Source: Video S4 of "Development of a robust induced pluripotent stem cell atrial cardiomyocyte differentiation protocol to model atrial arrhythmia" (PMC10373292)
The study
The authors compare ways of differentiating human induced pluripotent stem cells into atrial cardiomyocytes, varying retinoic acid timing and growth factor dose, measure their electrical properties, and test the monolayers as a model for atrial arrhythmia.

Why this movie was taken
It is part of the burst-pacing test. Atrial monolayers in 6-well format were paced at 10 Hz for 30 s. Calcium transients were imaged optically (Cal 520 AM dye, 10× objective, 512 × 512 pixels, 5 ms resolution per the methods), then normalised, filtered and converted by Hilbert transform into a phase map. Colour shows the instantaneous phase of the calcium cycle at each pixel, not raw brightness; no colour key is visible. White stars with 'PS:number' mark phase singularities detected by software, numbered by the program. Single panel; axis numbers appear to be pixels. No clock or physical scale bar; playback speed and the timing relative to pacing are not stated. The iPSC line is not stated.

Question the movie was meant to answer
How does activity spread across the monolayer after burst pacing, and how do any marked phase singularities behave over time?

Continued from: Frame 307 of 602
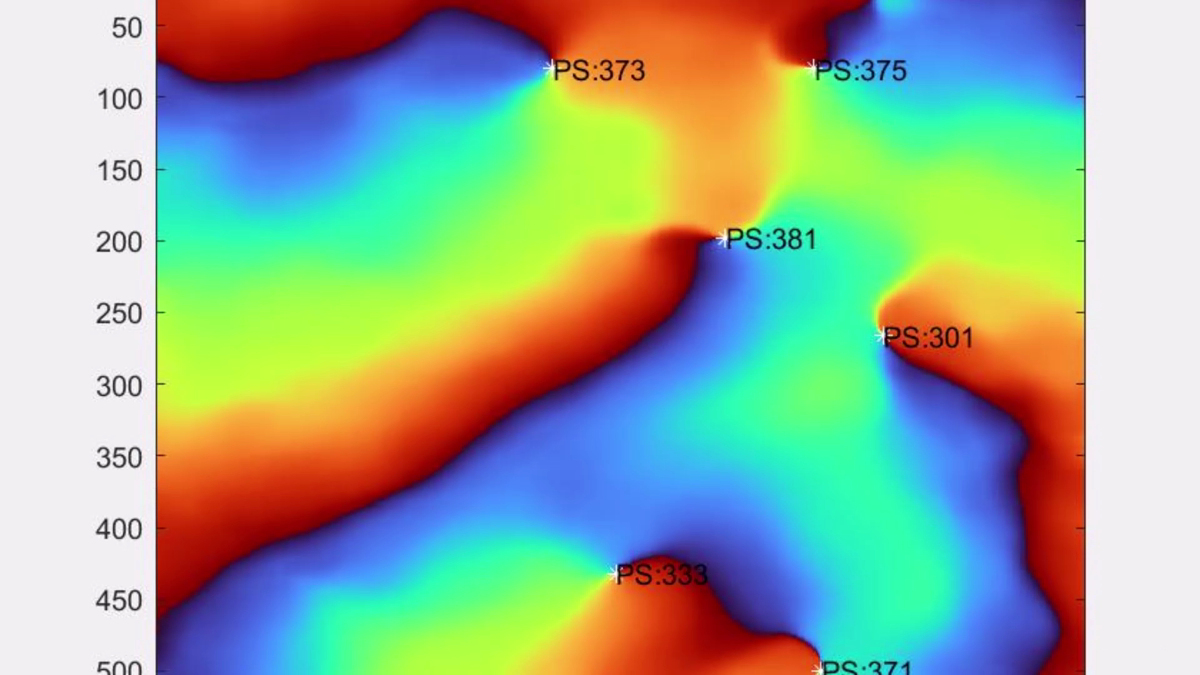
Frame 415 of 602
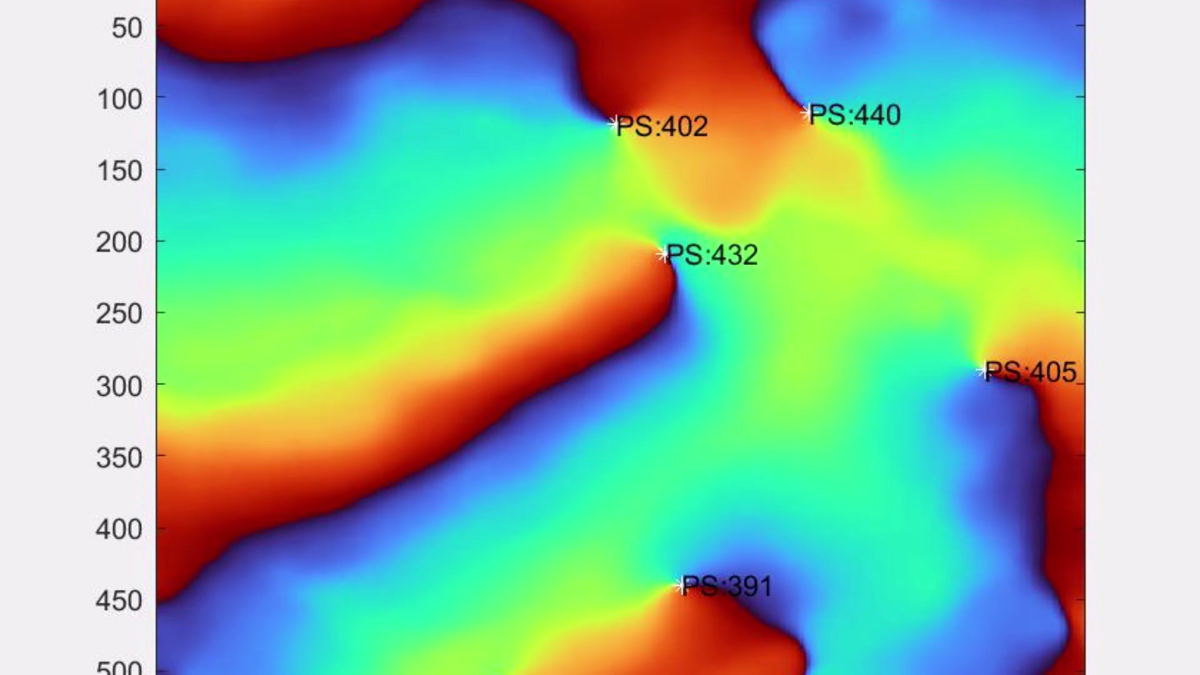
Re-entry has lasted about eleven more cycles in a similar arrangement, but with different rotors. PS:333 drifted out through the lower edge, PS:301 ended on the right flank beside a short-lived tip of opposite sense, and PS:381 descended through the centre and also left. PS:391, which appeared at the left end of the gap near frame 343, has moved down into PS:333's former place. The pattern lasts because tips are replaced along the same routes, not because individual rotors are stable. In the latest cycle PS:391 makes a full counterclockwise turn and PS:405 a full clockwise one, their arms again merging into a front that climbs between them. PS:405 drifts toward the right edge, where it could eventually leave the field.

The gap probably holds one tip in place. A counterclockwise tip, now labelled PS:432, has stayed near its left end for about four cycles and completes another turn there, so not every marker at this gap is merely a block artefact. The patch above it still fires late, then passes activation upward between PS:402 and PS:440, which also turn in opposite directions. A separate front enters at the upper left as the patch's front exits upward, so that corridor is not the descending wave's only visible source.

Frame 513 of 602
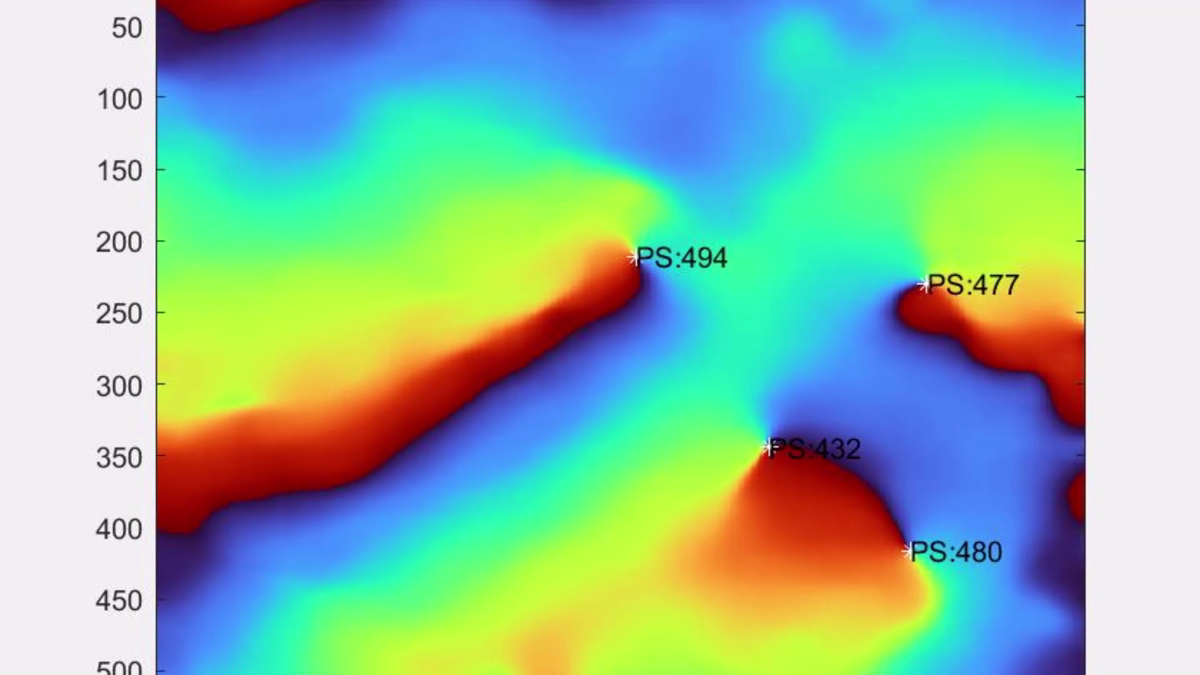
Re-entry persists, and its rotors are again being replaced in a recognisable way. PS:432 stayed at the left end of the gap until shortly after the previous frame, then detached and moved down and right into the central tissue. Continuous tracking supports its label, so one rotor has survived these ten or so cycles. In the latest cycle it completes a counterclockwise turn and PS:480 a clockwise one, and their arms merge below into a front that climbs through the narrow space between them. This compact pair drifts downward together. PS:480 continues the clockwise rotation that PS:440 carried earlier, so renumbering need not mean termination. PS:391 vanished near the lower edge, and PS:405 was lost as it descended the right flank.

The gap therefore anchors a tip only for a while and then sheds it; in other cardiac tissue, waves that slow near an obstacle at fast rates can detach from it and drift [PMC10604593]. The next one is already in place: PS:494 and PS:496 appeared there with opposite senses, and PS:496 then met PS:464 and both vanished. PS:494 keeps the counterclockwise rotation, close to where PS:432 had been.

PS:477 turns clockwise on the right. The descending wave on the left crosses a steep oblique step, suggesting delayed conduction there without complete block.

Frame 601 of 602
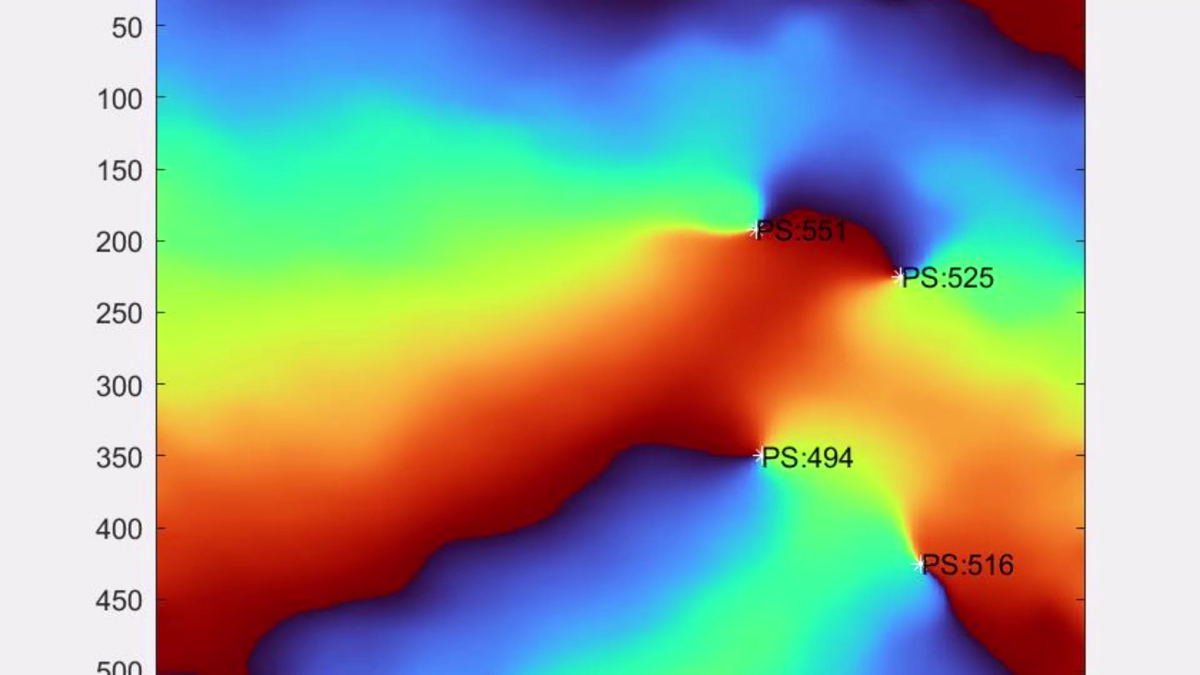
Re-entry is still running as the recording closes, and the cycle of rotor replacement has repeated. PS:494, last seen at the left end of the gap, has detached and now occupies nearly the central site PS:432 held, after about nine cycles of continuous rotation. PS:432 itself drifted out through the lower edge near frame 563. This supports the idea that the gap seeds rotors that drift away. Its partner PS:516 is PS:477 renumbered, which has moved down the right flank.

In the latest cycle PS:494 completes a counterclockwise turn and PS:516 a clockwise one. The front climbing between them joins PS:525's clockwise arm and escapes upward beside PS:551, which takes over the counterclockwise arm of PS:547. Two stacked figure-of-eight pairs therefore share the tissue, and the lower one feeds the upper.

At the left border of the patch above the gap, PS:521 turned counterclockwise for about five cycles before it was relabelled and lost, probably by meeting a tip of opposite sense. The descending left wave now passes smoothly through the oblique step, so that delay comes and goes and is probably incomplete recovery, although phase is least reliable at the end of a recording. The sheet thus sustains re-entry through rotors that are held briefly, shed and replaced.

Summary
Human iPSC-derived atrial cardiomyocytes fire and excite their neighbours, then stay refractory while they recover. Cal 520 phase reports each site's place in that cycle. Normally a wave dies once it has crossed the sheet, but here broken wave ends curl into re-entry, and it lasts from the first frame to the last.

In frames 1–11, three arms turned, two of them as a counter-rotating pair, and colliding fronts left no wave. These tips then drifted out or cancelled. By frame 109 a new pair had come from the ends of a fixed step in the upper centre, and further tips followed the same routes through frames 307, 415, 513 and 601.

Around frame 239 the map looks almost uniform. The companion calcium recording of this field (Video S2), which matches the map wave for wave up to about frame 237, shows normal fronts still crossing the sheet then. The uniform look is therefore mostly a lapse of the phase estimate, not collapse or block. Similar lapses occur near frames 31 and 111, and probably 267.

One cycle takes about 9.5 frames, varying between roughly 9 and 11. Real time and pacing times are unknown.

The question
The movie answers this partly. Activity spreads as descending broad waves combined with rotating arms that merge into fronts between counter-rotating singularities (frames 1–9, 307, 415, 601). Some singularities turn for many cycles while drifting: PS:432 kept its label for about 17 cycles. Counterclockwise tips tend to descend through the left and centre, clockwise ones down the right flank; many are lost near the lower edge. Most markers last less than one cycle and probably reflect block, collision or unreliable phase; false singularities at conduction block are a known weakness of phase maps [PMC13705599].

PS:432 and earlier tips at the gap were held only for a while, and re-entry outlived individual tips. The movie cannot show that pacing caused it, because it has no pacing marker or unpaced comparison. Sources outside the field are also possible.

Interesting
First, the fixed step (frames 1, 9, 109, 307, 415) has a likely structural cause. In the calcium recording it lies on a curved patch whose signal swings about half as much as its neighbours'. It could be a hole, or cells that are non-excitable or poorly loaded with dye. I am confident of its position, less so of its nature. Membrane, troponin and connexin staining of the same spot, with slow pacing from several directions, would test this.

Second, this gap seems to seed rotors. Counterclockwise tips arose at or near its left end repeatedly (PS:199, PS:206, PS:391, PS:432, PS:494) and then moved down. PS:432 was held there for about four cycles before it detached. In other cardiac tissue, waves that slow beside an obstacle at fast rates can detach and drift [PMC10604593]. My confidence is moderate, since this is one sheet. Filling the gap, or patterning gaps of known size, would test it.

Third, a phase map can hide live rotors. I am confident of this at frames 31, 111 and 237, where the calcium movie can be compared. From frame 239 on I infer it, because that movie has ended. Recomputing phase after removing the slow baseline, with voltage imaging, would test it.

